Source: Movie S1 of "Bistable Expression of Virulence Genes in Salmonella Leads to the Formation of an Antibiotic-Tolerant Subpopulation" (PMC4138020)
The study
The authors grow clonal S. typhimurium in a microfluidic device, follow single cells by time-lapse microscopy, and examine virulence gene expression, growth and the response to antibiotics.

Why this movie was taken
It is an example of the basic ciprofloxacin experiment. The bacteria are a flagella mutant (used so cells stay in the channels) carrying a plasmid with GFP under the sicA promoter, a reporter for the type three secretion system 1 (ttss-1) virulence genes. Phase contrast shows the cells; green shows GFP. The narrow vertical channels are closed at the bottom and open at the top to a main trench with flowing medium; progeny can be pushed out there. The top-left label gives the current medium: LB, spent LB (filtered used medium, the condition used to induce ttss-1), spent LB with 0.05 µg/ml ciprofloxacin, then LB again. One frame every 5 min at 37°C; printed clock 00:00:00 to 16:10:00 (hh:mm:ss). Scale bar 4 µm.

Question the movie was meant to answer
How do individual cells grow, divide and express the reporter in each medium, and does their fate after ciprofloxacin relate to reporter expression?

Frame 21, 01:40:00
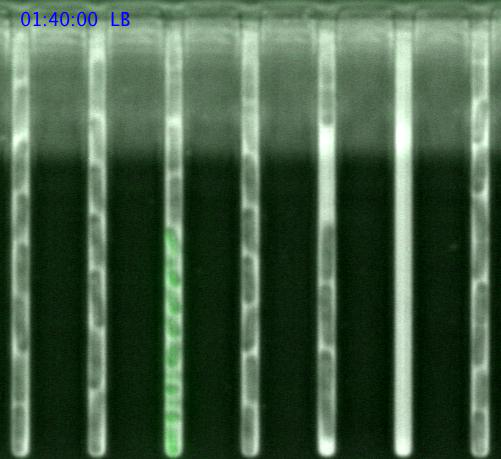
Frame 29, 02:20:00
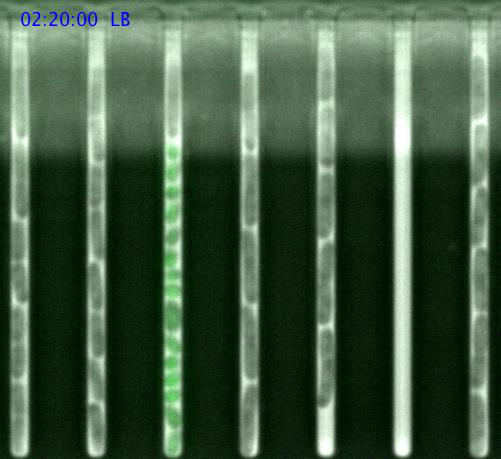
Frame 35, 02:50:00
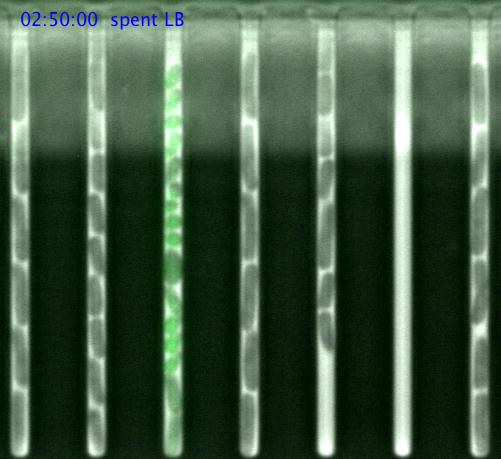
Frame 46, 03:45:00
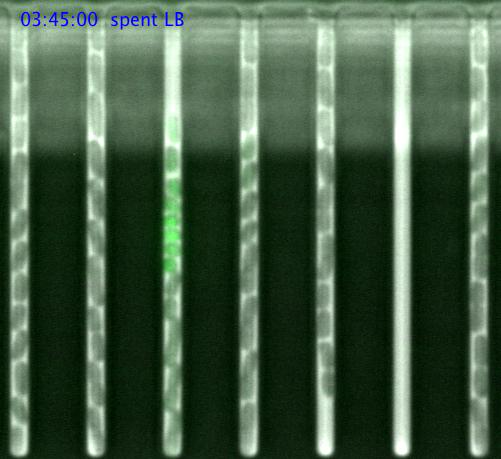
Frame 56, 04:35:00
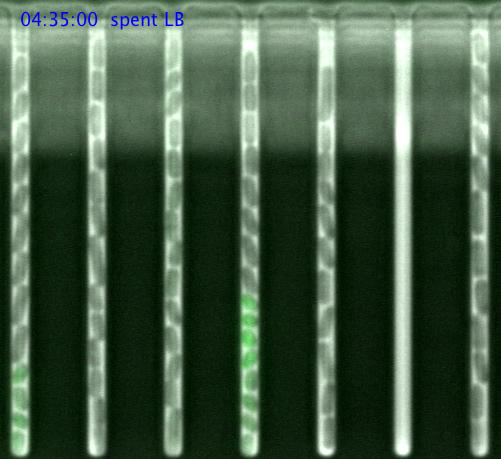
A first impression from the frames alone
The lineage already expressing ttss-1 switches off in the inducing medium while silent lineages switch on. Seen in frames: after the change to spent LB, the third channel's closed-end positive cells pale and outgrow their relatives, with a sharp dim-bright boundary along the file at frame 45. Over the same period previously negative cells in the first and fourth channels gain GFP (frames 50-56). Established knowledge: ttss-1 is described as bistable, and spent LB is the inducing condition. Inference: the same medium coincides with opposite transitions, so response may depend on lineage history, for example through a pulse-like or refractory programme or an internal growth feedback. The sharp boundary fits a change inherited by one branch rather than a local gradient. Loss of reporter synthesis alone is possible.

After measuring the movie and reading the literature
Virulence switch-off began before the medium change
In one channel a family of Salmonella cells faded while its sister family kept brightening, and the fading began in fresh medium before the inducing medium arrived, so that medium did not start this switch, although whether it sped up the later fading could not be tested.

Not tested: promoter activity on a full lineage tree, off-rates in the two media, and any second reporter. The conclusion is therefore about when fading began, not why.

Salmonella cells that make the ttss-1 secretion system grow slowly and pass the state to daughters. The first reader saw channel 3's closed-end cells pale while silent cells in channels 1 and 4 lit up, and proposed opposite transitions under the same medium.

The paling is real. Channel 3's bottom cells dim, a sharp boundary forms, and the dim branch pushes the bright one out. Mother-cell GFP falls from about 46 to about 15 units by frames 43-45, against noise of about 1; channels 1 and 4 gain GFP by frame 56.

The timing breaks the interpretation. The spent-LB label first appears at frame 33, and negative channels stall at frames 33-36, marking arrival. Already by frame 32 the paling branch had fallen from parity with its bright sister branch to about half its brightness (1.05 to 0.54). Silent lineages lit only from about frame 45-50.

The fading is mostly dilution. From frame 32 to 48 the branch lengthens 2.9-fold while total GFP changes little; it grows at 1.0-1.4 doublings/h against 0.63 in the sister, which gains GFP to 84k by frame 38.

Some measurements cut the other way. The branch still gained GFP in LB and stopped only near the medium's arrival; the sister's gain slowed too. Most of the fold-loss falls in spent LB. The medium may have speeded the event.

Other movies are mixed. Of four followable LB-positive lineages in three movies, all show a paling branch. Onset is clearly in LB in two (channel 3; S4 x=421), mixed in one (S3 x=337), and in spent LB in one (S3 x=108), where the mother side stays bright. S2 and S5 do not test it.

One faint descendant within the paled branch relit at frames 57-64. This single case argues against permanent shut-off and plasmid loss in that cell.

My reading, about 65% likely, is inherited ON to OFF switching that does not need spent LB, followed by faster growth. Its cause, and whether ttss-1 itself is off, are untested.

The source plots bottom-cell GFP in Fig 1B, with some traces raised in LB and later lower, but I found no discussion. Sturm et al. saw two fading microcolonies and called off-switching not substantial. New here is only an event timed before a medium change, beside an ON sister branch.

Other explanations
1) Spent LB triggers or completes OFF in already-ON cells. For: S3 x=108 starts in spent LB, S3 x=337 finishes there, channel 3 synthesis nears zero at arrival, sister gain slows. Against as a trigger: channel 3 and S4 x=421 start before the label; sister (70k to 84k, frames 34-38) and S3 x=108 mother side stay ON in spent LB. As sole trigger about 5%; as an accelerator about 15%.
2) Refractory or pulse programme. For: channel 3's closed-end cells stay off until ciprofloxacin while channels 1 and 4 induce. Against: one paled descendant relights about 2.5 h after the off event, a single faint case. About 5%.
3) Reporter plasmid loss or mutation. For: gives flat total GFP and faster growth; no ampicillin listed for the microscopy medium. Against: that one relighting case; paling in all 4 lineages. Partial copy loss not excluded. About 6%.
4) Nutrient gradient along the channel. Against: sharp boundary moving with cells; S3 x=108 is bright nearest the closed end. About 2%.
5) Optical artefact or bleaching. Against: opposite trends in the same frames. About 2%.

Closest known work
Nearest: PMC3145796 (Sturm 2011, passages read). Same psicA-gfp reporter and spent LB, on agar pads: onset in 15 of 135 initially negative microcolonies, slower TTSS-1+ growth, two microcolonies with falling fluorescence 'as expected for off-switching', rate judged not substantial. Left as new: an off event timed before a medium change, with its sister branch still ON in the same channel.
PMC7909444 (passages read): cells ON for SPI-1 or flagella divide only after going OFF; agar pad, no medium shift.
PMC6173691 (passages read): sorted ON and OFF cells regenerate mixed populations; no lineage timing.
PMC4138020: source, opened.
PMC10597342: search result only, not opened.

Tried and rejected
Medium arrival as the start of channel 3 paling: rejected, paling precedes it. A second off event in the large mid-file cell of channel 3: GFP stays at 30-43 from frame 24 to 38 while neighbours brighten, so at most slower accumulation. S3 x=108 as an OFF mother that re-induces: rejected, the mother side never went off. S5 as a repeat: no green signal. Six searches found nothing closer than Sturm 2011.

